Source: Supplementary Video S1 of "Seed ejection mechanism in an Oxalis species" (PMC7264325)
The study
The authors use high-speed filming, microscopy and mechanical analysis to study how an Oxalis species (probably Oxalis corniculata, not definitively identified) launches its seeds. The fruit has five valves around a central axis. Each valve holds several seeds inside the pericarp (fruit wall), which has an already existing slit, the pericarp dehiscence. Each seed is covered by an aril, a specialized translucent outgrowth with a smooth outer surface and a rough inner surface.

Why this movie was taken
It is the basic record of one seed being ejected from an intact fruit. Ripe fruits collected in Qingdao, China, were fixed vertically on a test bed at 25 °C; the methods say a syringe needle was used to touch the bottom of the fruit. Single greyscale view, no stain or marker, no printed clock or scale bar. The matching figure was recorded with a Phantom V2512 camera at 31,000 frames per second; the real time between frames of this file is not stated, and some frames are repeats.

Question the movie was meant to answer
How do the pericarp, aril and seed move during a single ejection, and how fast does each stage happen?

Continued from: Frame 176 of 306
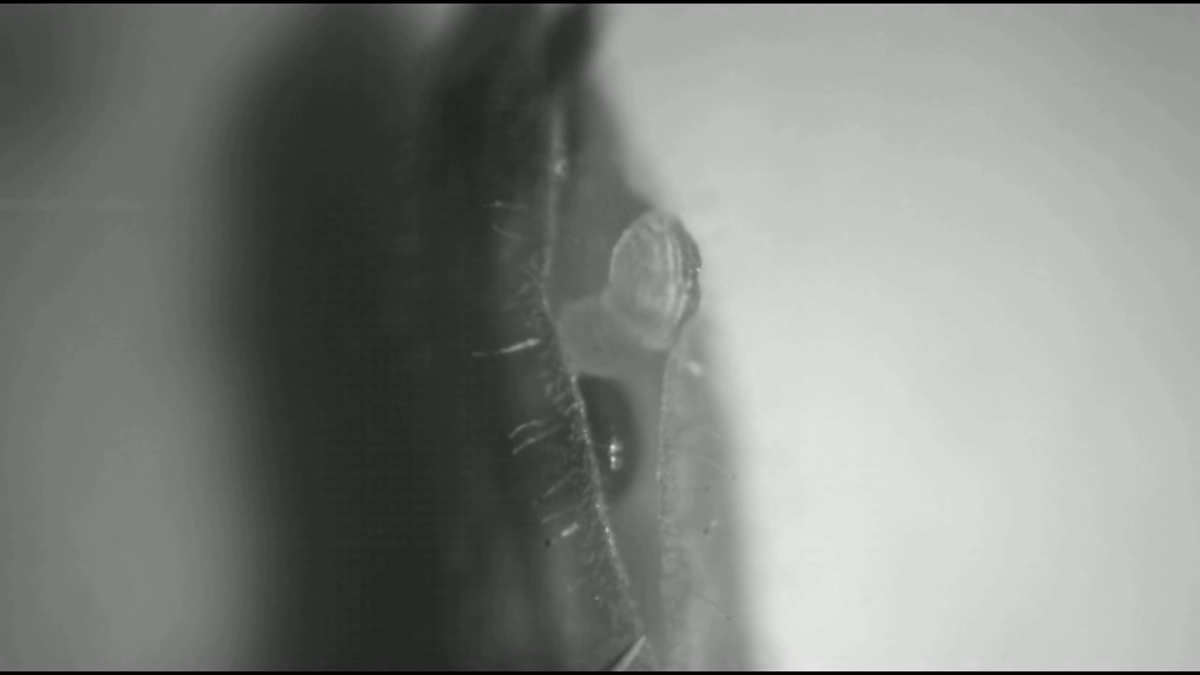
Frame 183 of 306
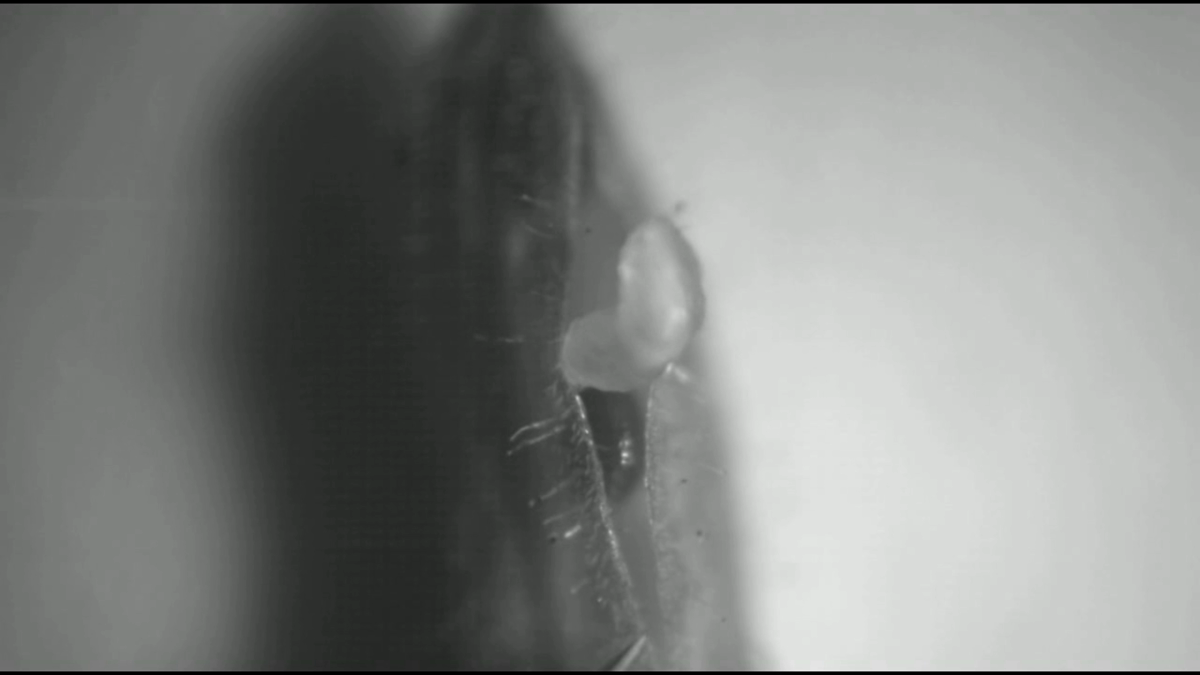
The seed has now left the view, and what continues is passive: the fruit wall closes and carries the spent aril with it. Both lips keep moving inward by small steps, and the opposite lip now covers more of the gap beside the neighbouring seed. The hairs on the upper part of the hairy lip dim as it swings back, probably because the lip is rotating as well as shifting. This extends the elastic recoil already described.

The aril's outward lobe lengthens over several steps. A smooth, pale face spreads across it while its ridged, rough side is carried to a dark rim on the outer edge, where displaced lip may also contribute. The tissue is probably twisting or curling as the lips squeeze it, rather than losing its folds, as "settling" suggested. The smaller lobe rounds up between the lips. The bulge in the fruit's shadow, which had been fading as the wall fell back, starts to darken again, so the coat may be beginning to stand out toward us.

The neighbouring aril moves slightly with the wall but remains unfired, and the spent coat stays in the seam instead of following its seed.

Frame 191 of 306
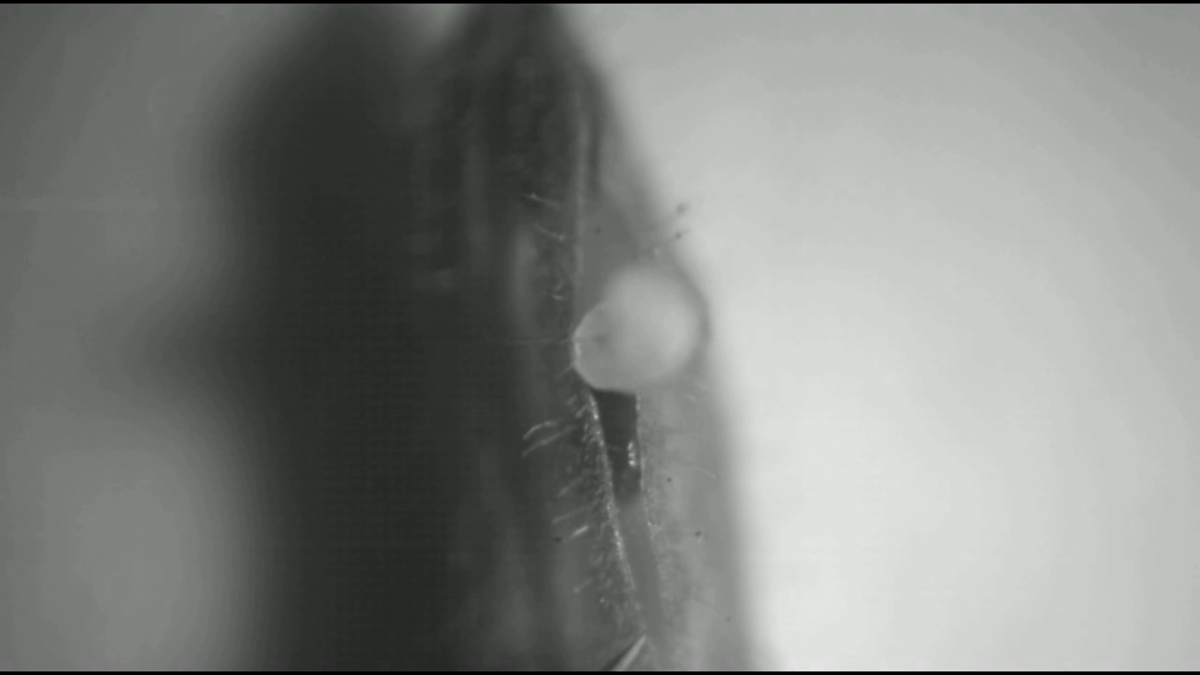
The closing fruit wall is probably levering the spent aril outward, so the empty coat now tips toward us out of the seam. Its long outward lobe shortens, broadens and loses focus until it overlaps the smaller lobe as one round body, while its base stays between the lips. Foreshortening explains this better than swelling, because the dark rim and surface relief fade as the outline rounds up. A dark, blurred bulge also grows at the same height on the shaded far side of the fruit. The flying seed threw a similar dark patch there during launch, so this is most likely the shadow of the protruding coat, and its growth away from the fruit supports movement toward us. A push left over from the aril's own recovery could help tip it.

Both lips keep converging in small steps, and the opposite lip now reaches the neighbouring seed's glint. That aril remains unfired, so the recoil is partly re-covering it. My earlier "twisting or curling" of the spent aril may have been largely the start of this tilt.

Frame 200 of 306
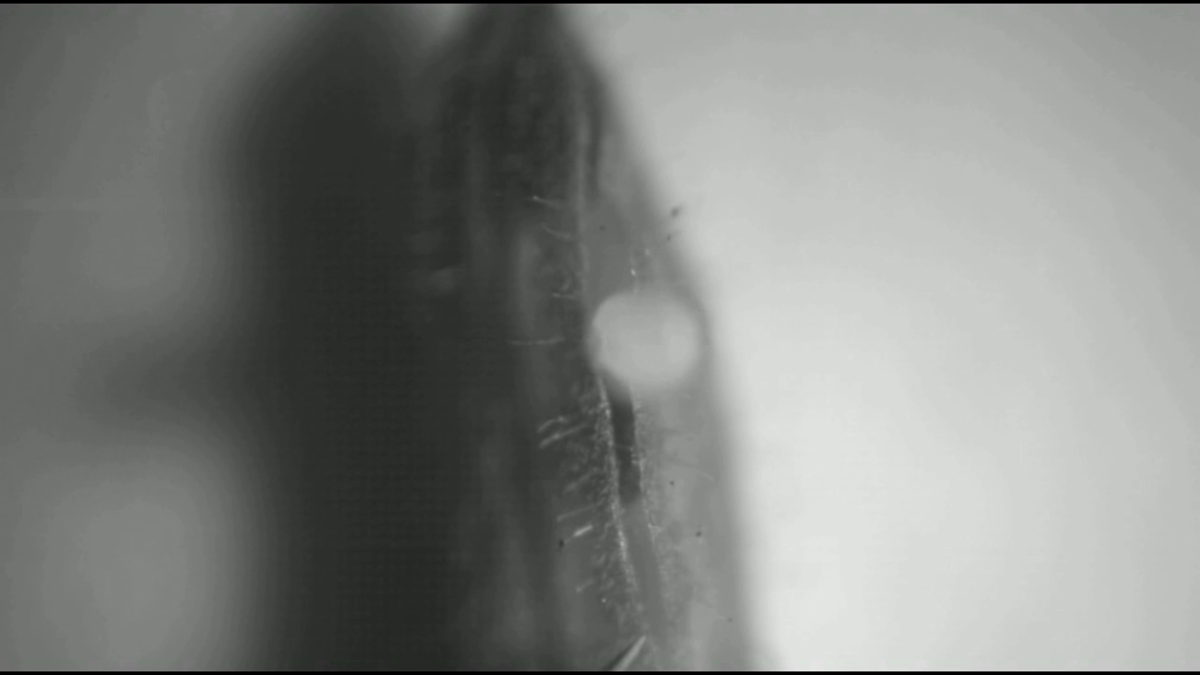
The spent aril is now probably being squeezed out of the seam by the closing lips, so the empty coat follows its seed much later and far more slowly. Its smaller lobe, until now in focus against the hairy lip, draws to a bright-tipped point there, then pulls away as a blunt, slightly notched edge. The point suggests a last wet or tissue contact letting go. Both lobes then merge into one blurred, smaller disc, as expected if the coat now projects toward us with little left at the plane of the lips. A hidden stalk could still hold it, so detachment is not certain.

The coat's shadow lengthens away from the fruit and lowers along with the aril, which fits movement toward us and slightly toward the needle. Fine specks exposed above the coat may be leftover fluid or hair tips.

The hairy lip continues inward and the gap narrows further, hiding the neighbouring seed's glint; with no outward bulge there, that aril has probably been covered rather than fired.

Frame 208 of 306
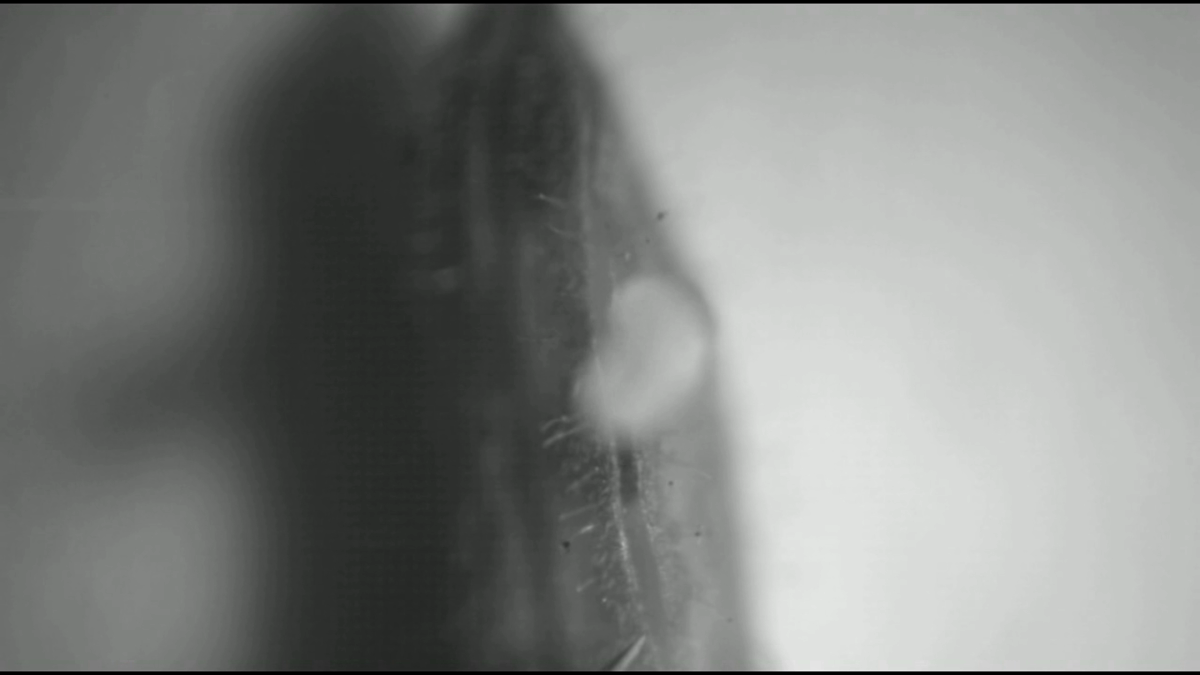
The spent aril is probably tumbling slowly in front of the seam, showing its curved shape as it turns. Its round outline lengthens into a bean with a shallow notch on the side facing the hairy lip, while its centre shifts only slightly toward the needle. One end now overlaps the lip and partly hides its hairs, so that end lies nearer to us than the wall. An everted, curled coat seen first end-on and then obliquely would do this; renewed swelling is less likely, so the smaller disc in my last note was probably foreshortening. No stalk is visible, but the coat could hide one, so detachment remains unproven.

The shape changes in a few steps, with near-repeated frames between them. The far-side dark bulge lowers as the coat extends downward, again favouring its shadow. Both lips creep together and the gap narrows further, so elastic recoil continues, with no sign of a second aril firing.

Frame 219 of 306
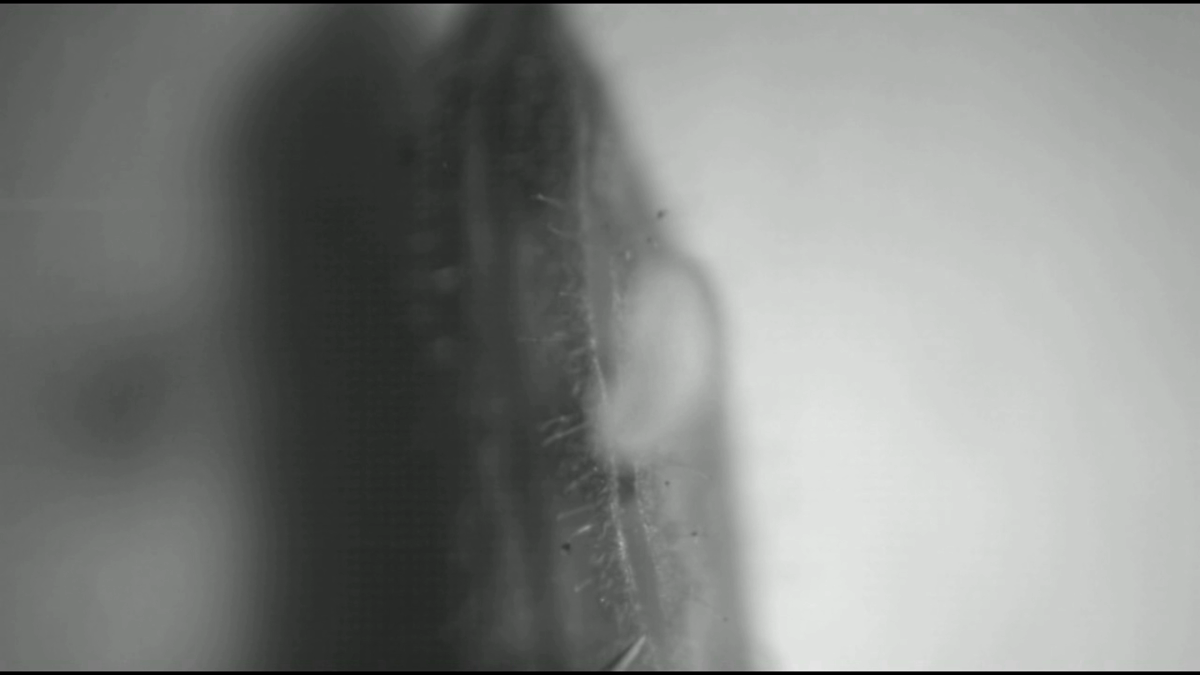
The spent aril now appears to be free of the fruit, drifting toward the camera as it turns. The coat elongates along the valve and its notch opens into a long, shallow concave side, while its outline enlarges and softens. Turning a curled, everted coat explains the new shape, and movement farther out of focus probably explains much of the growth; renewed swelling of its cells is not needed.

The dark patch on the far side gives the best new evidence for detachment: it changes from a bulge joined to the fruit into an isolated, rounded spot. If this is the coat's shadow, as its parallel changes suggest, the coat no longer has a broad connection to the seam, although a fine strand could go unseen.

As the coat turns, it uncovers more of the hairy lip, whose hairs and edge stay nearly still. The dark gap below shortens slightly, so pericarp recoil is probably nearing its end. No second aril fires.

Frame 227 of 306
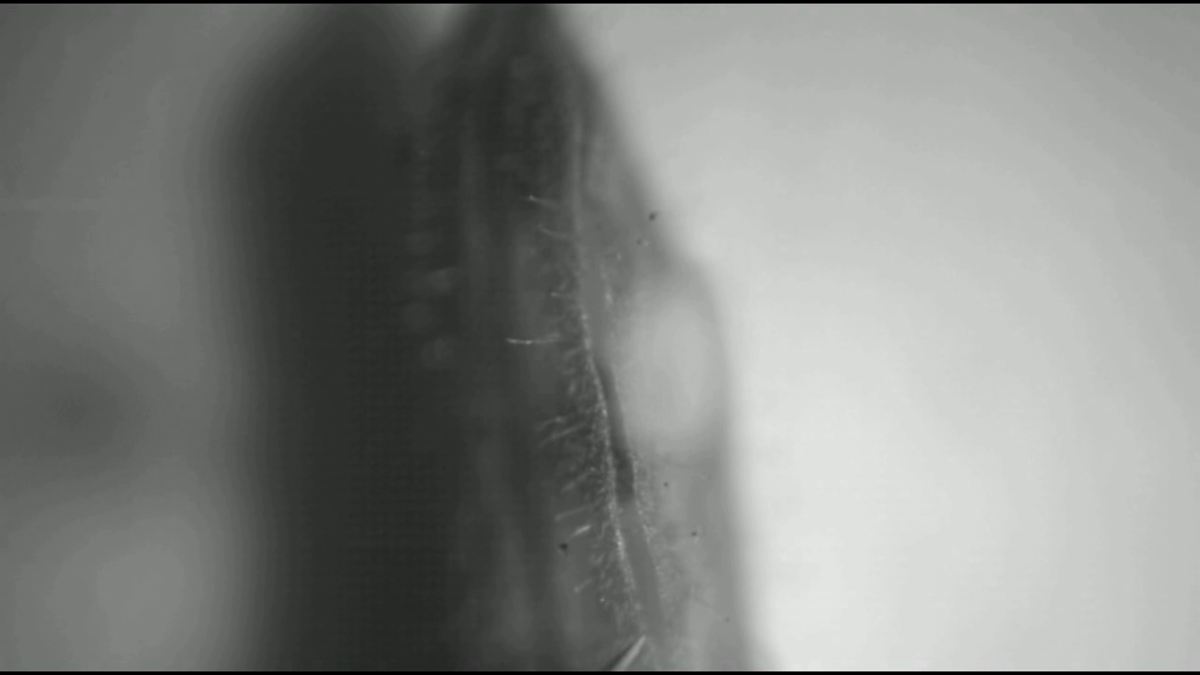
The spent aril is pulling clear of the fruit, and the wall beneath continues its slow elastic return. The empty coat draws away from the hairy lip in small steps while its bean shape rounds into a softer, more upright oval. This fits a curled, everted coat turning and moving farther out of focus toward us, rather than its tissue relaxing. No strand spans the space that opens beside the lip. The probable shadow also slides away from the fruit and fades, as expected if the coat is moving farther out; both strengthen the case for detachment.

The coat's departure uncovers a longer stretch of the seam, now a narrow dark slit with no torn tissue protruding. Part of the gap's apparent shortening in my last note was therefore probably the coat covering it. The upper hairy lip still shifts inward, and one of its hairs brightens, probably as the lip rotates, so recoil has not quite ended. No second seed fires.

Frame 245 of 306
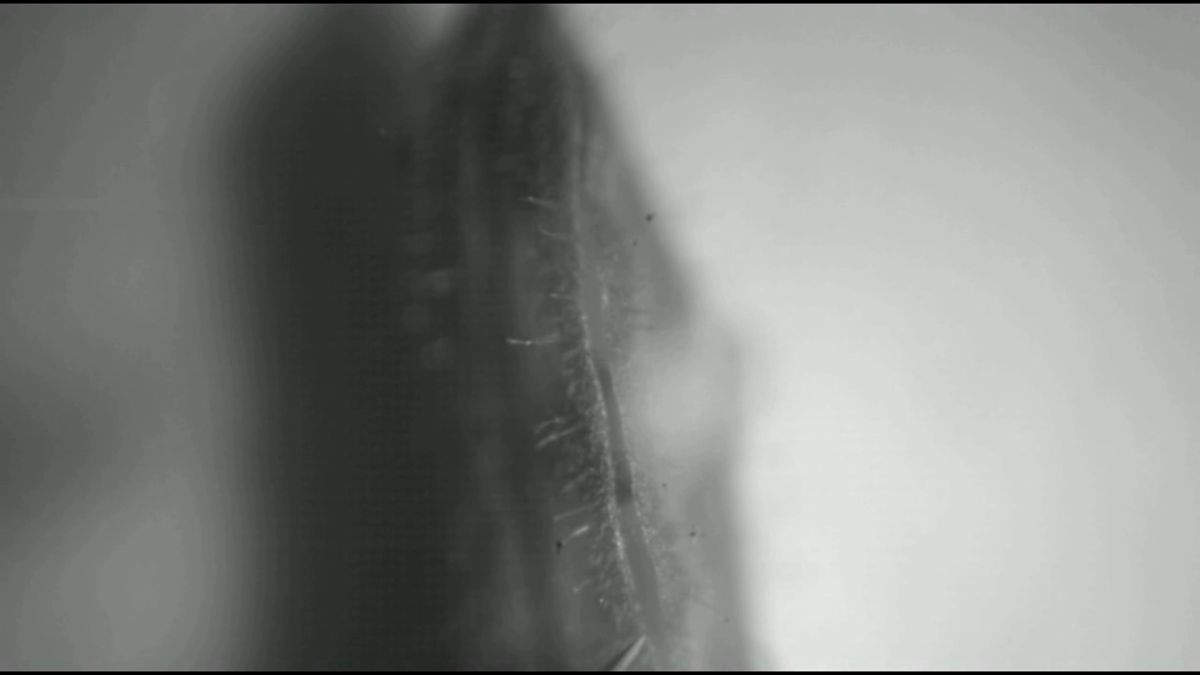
The empty aril keeps coasting away from the fruit, while the pericarp's return behind it has nearly stopped. The coat first shortens from an upright oval to a rounder body, then broadens and fades into a diffuse haze whose outer side spills past the valve's edge by the last frames. A curled coat tumbling farther out of focus toward us explains this better than tissue spreading or dissolving. Its probable shadow also moves farther from the fruit and broadens, as expected for an object still moving outward.

The coat's shift toward the needle uncovers the upper valve wall, where short hairs reappear and no strand links coat to seam. Where the seed came out, the lips have not met again: a smooth grey strip, much wider than the fine line present before firing, still separates them. The valve yielded along its existing slit without any visible tear, but its return is not complete.

The dark slit, which lies over the unfired neighbour rather than over the emptied site, pales slightly while the hairy lip and its hairs barely move. The dark between the lips may be that seed showing through, and no bulge suggests another aril firing.

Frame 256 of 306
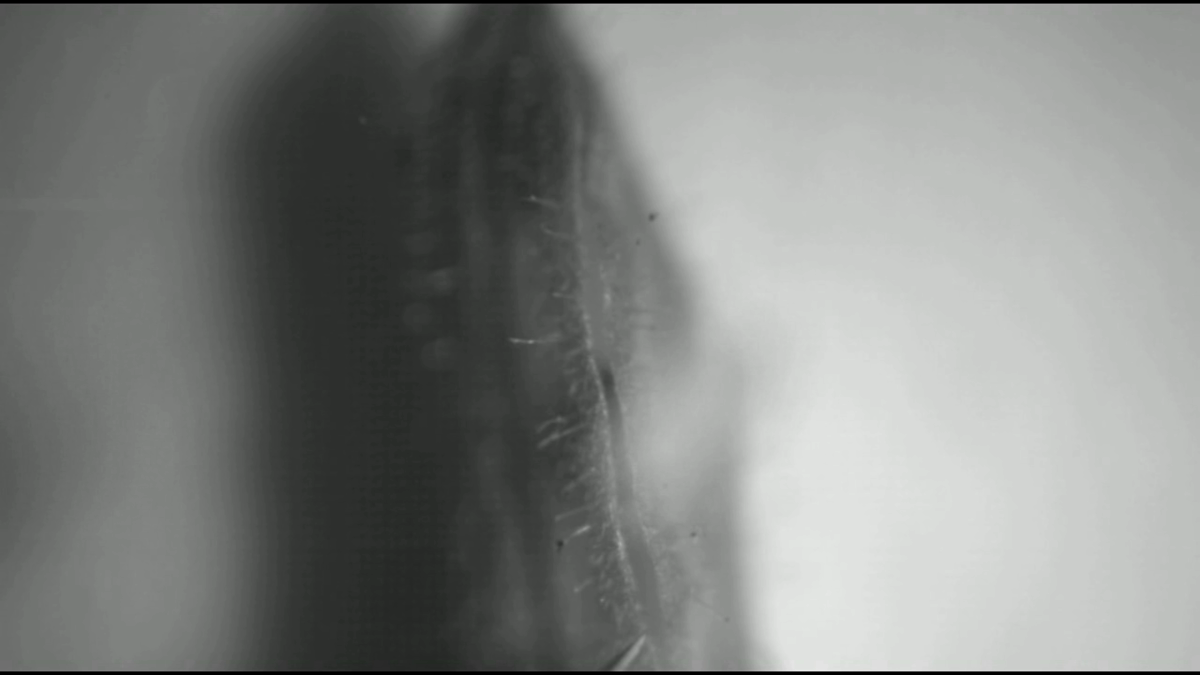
The pericarp has almost come to rest, while the empty aril continues its passive flight away from it. The coat's haze grows fainter and broader and shifts toward the needle, becoming an oblique smear along the valve. This still fits a tumbling coat moving farther out of focus. Its probable shadow slides almost out of view, as expected if the coat is still travelling outward.

The slit pales from its lower end upward, leaving clear darkness mainly at its top, yet its width and lip edges hardly change. Further closure is therefore a poor explanation; the passing coat probably veils its lower part, although inner tissue shifting up beneath the lips could also lighten it. The slight paling I linked to slow recoil earlier may have had the same cause.

The lips and hairs show at most a barely detectable shift, so most visible elastic return is over. The neighbouring seed stays covered, and no second aril fires.

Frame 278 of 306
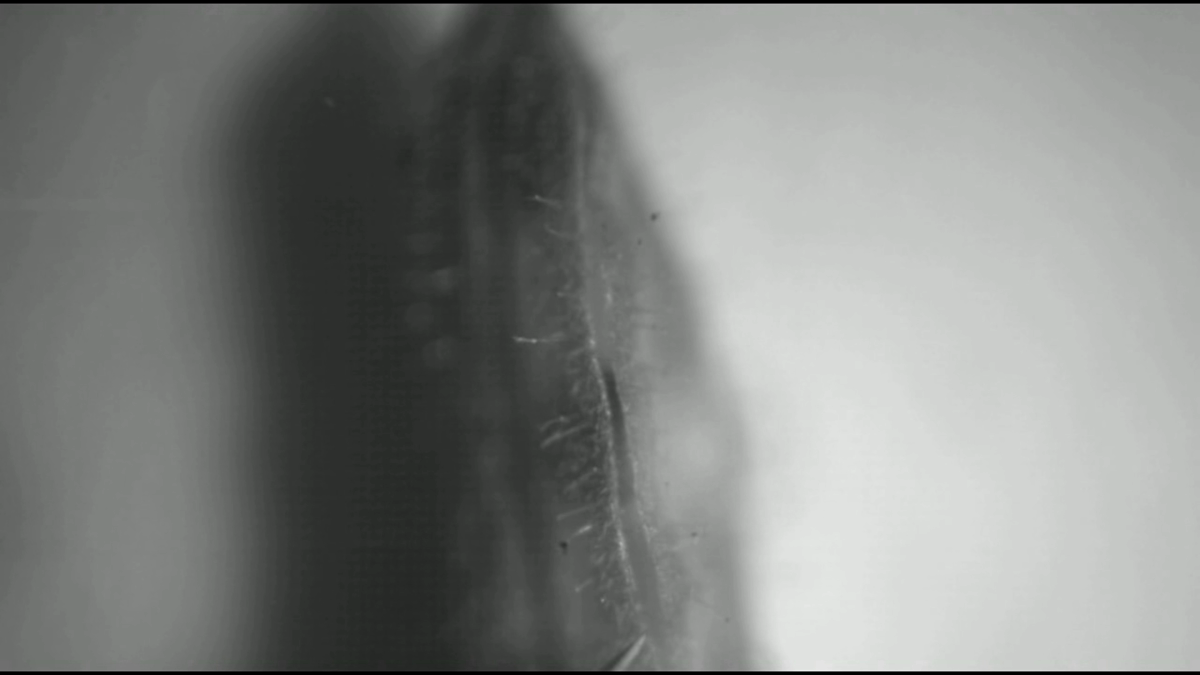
The fired valve is essentially at rest, and the empty aril's continued tumbling explains most of what changes. The coat's oblique smear contracts into a small, round, pale patch over the valve, as expected if a curled coat, far out of focus, is turning end-on again. As it contracts, the slit's darkness returns from the top downward and the valve's outer contour becomes continuous. That reversal supports the passing coat as a veil and weakens my alternative of inner tissue rising beneath the lips.

The slit stays about equally wide, so the wall is no longer visibly closing. Both lips, with their hairs, edge very slightly outward together while the probable needle stays put, perhaps a slow sway of the unloaded fruit. A faint speck drifts steadily away across the dark far side, possibly a shed fluid droplet, though its origin is unseen.

No bulge forms along the seam: one seed's launch has set off no second firing in view.

